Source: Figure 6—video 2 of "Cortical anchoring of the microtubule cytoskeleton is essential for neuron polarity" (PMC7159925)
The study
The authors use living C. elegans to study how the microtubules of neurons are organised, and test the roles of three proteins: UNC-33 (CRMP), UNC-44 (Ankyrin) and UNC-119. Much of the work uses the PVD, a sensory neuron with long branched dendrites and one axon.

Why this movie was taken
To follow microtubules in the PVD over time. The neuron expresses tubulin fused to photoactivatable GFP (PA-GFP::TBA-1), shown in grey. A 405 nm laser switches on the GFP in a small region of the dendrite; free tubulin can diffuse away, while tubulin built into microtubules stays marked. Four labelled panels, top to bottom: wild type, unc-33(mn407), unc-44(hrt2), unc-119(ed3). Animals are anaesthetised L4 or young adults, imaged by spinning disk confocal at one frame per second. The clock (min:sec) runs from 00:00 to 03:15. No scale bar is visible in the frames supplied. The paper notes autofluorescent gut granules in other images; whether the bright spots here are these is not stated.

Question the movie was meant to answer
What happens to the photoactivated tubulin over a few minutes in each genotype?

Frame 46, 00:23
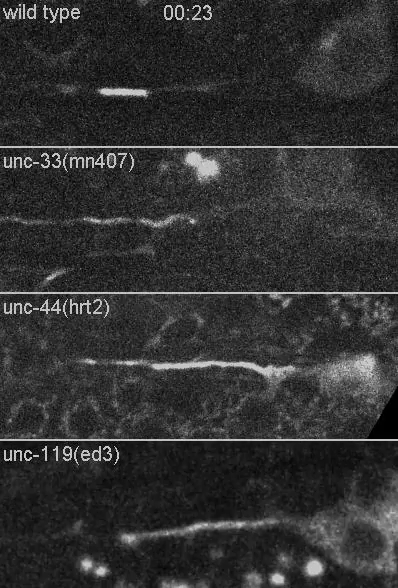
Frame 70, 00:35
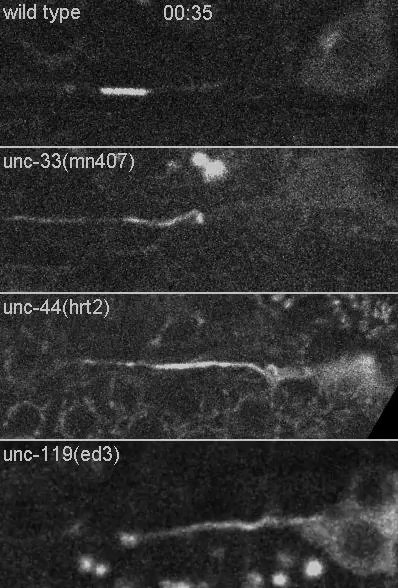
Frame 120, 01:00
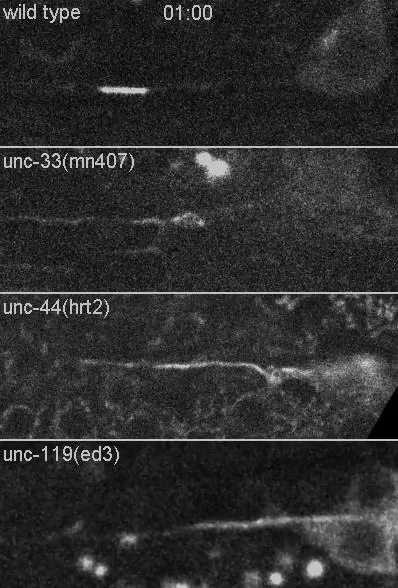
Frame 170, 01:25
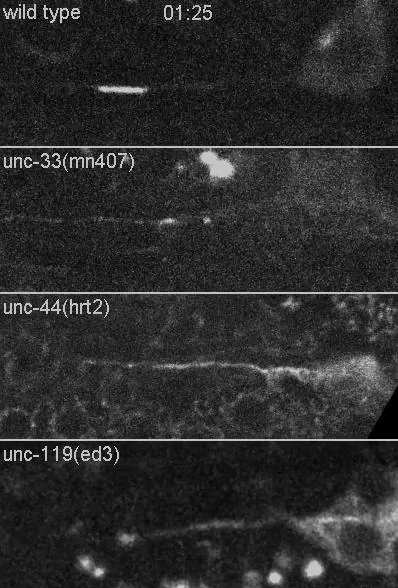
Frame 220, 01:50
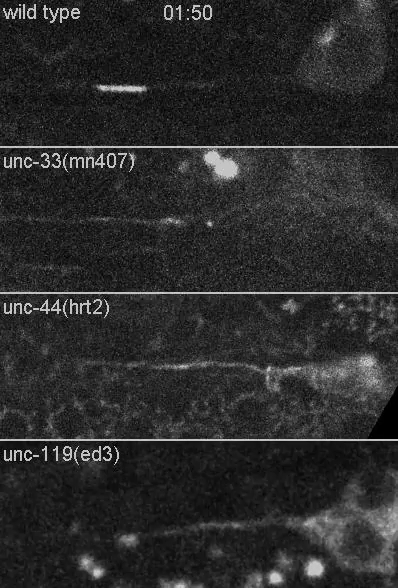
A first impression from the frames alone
The branch junction is a recurrent hinge where the unc-33 array bends, splits and curls. Seen: the strand dips here at 00:35-00:44, a gap opens here at 00:50, it folds into a hook or fork at 01:07-01:12, a short segment rests here from 01:18, a tiny ring forms here at 02:30, and the strand bends here again at 02:47-02:58. The notes stress the bright spot nearer the soma, but many events centre on the junction. Inference: a branch point may offer sideways room, a residual attachment or competing tracks, so sliding polymer buckles or divides there.

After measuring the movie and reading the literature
Sliding microtubules fold up at a branch point
In one worm neuron lacking UNC-33, loose microtubules repeatedly bend and coil where a side branch joins the dendrite, and one piece stays there for over a minute before straightening and moving on; the paper already reports buckling at branch points.

Without UNC-33, microtubules in the PVD dendrite slide. The question was whether a branch point acts as a hinge for them. This rests on one unc-33 neuron, and no anchor, motor or force was imaged.

The place is real. The fill in Figure 6C shows a branch with a small web at x about 160-170 px and a fixed kink there. Bends above 20 deg are rare along 8 um of shaft (0-7%) and frequent at the web and just soma-side (24-38%). They are also frequent 1.5-2 um further on (28-53%), by a bright spot that contaminates the trace, so the junction is one of two bending sites here.

Three of six listed events hold at the junction. At 64-71 s the strand folds into a hook with a limb into the branch. From about 76 to 144 s a short bar rests at the web. At 147-150 s it is a ring about 1 um wide, which opens into a bar about 1.5 times longer, moves away from the soma and returns. Signal at the ring and after opening is 1.01-1.05 of that expected from fading, with a dip to 0.83-0.88 between, so I infer folded polymer. The late bend starts at the kink and moves soma-ward. The gap is present at 22 s, 1.6 um away, and travels with the array. The dip is the shape of the dendrite.

Does a branch matter, or only a kink? In unc-33;unc-104 the array slides through a kink without a branch with 0-3% deviant bends, and 11.5% beside the branch. Bending or looping at a junction is also seen by eye in one unc-44 neuron, at the unc-33;unc-104 junction and in one unc-33 MAPH-1 neuron. The coil-and-release sequence was not seen in those. Still arrays in wild type and unc-33;unc-116 show almost no angle change, but have no branch in the measured stretch; the still unc-116 array shows 6-8% next to a granule.

The best account is buckling of sliding polymer where the tube widens. Compression, kinesin-1 acting here, and residual attachment are untested.

The paper already states buckling at branchpoints in these mutants, citing Figure 6 video 1, and the Figure 6C kymograph displays the parked bar. Figure 6 supplement 1 covers plus-end growth only. Microtubule curling after loss of the Shot cross-linker is established in fly axons. What remains is a single coil, park and release sequence.

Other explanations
1. Static geometry: strand follows a kinked dendrite. Explains the dip. Against it as a whole: hook and ring change with time at one place; an unbranched kink in unc-33;unc-104 gives 0-3%. About 5-10%.
2. Residual attachment or capture at the web. For: a piece stays about 70 s. Against: it wobbles, uncoils and reverses. Not tested; about 10-15%, and may act together with buckling.
3. Opposed motors or competing tracks from the branch. For: a limb enters the branch, motion reverses. Not tested; can coexist.
4. Focus, drift or spot artefact. Blur at 72-74 s and the signal drop to 0.83-0.88 at 151-155 s may include focus change. Against: ring in four images, recovery to 1.03-1.05, small drift. About 5%.
5. Sampling of where marked polymer lies. Against: 189-534 measurements per 8-px bin on the shaft gave few bends.

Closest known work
Nearest: PMC7159925 (source; passages read). Same mutants and neuron, buckling at branchpoints stated. Left over: the time course of one marked piece (coil, park, uncoil, leave), seen once.
PMC9320987 (passages read): microtubule curling in Shot-deficient fly axons; not mapped to branch points in those passages.
PMC5298879 (passages read): coils and plectonemes of whole worm touch axons, not of a strand inside a dendrite.
PMC7904166 (opened; word search found no buckling passage): CRMP/UNC-33 and microtubule bundles in PVD.
PMC3591006 (not opened; abstract only): kinesin-1 and dendrite microtubule polarity.

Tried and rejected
Gap as a junction event: rejected, it travels with the array. Dip as a dynamic bend: rejected, fixed kink. Kink alone as cause: not favoured, 0-3% at an unbranched kink. Bend angles in unc-33;klc-2: unusable (1-65% across bins in an array that looks still, noise 18). Bend angles past the steep unc-33;unc-104 junction not measured; that case rests on images. unc-119 not measured. My first statement that the bar doubled in length is narrowed: the gain is about 1.5-fold and depends on threshold.

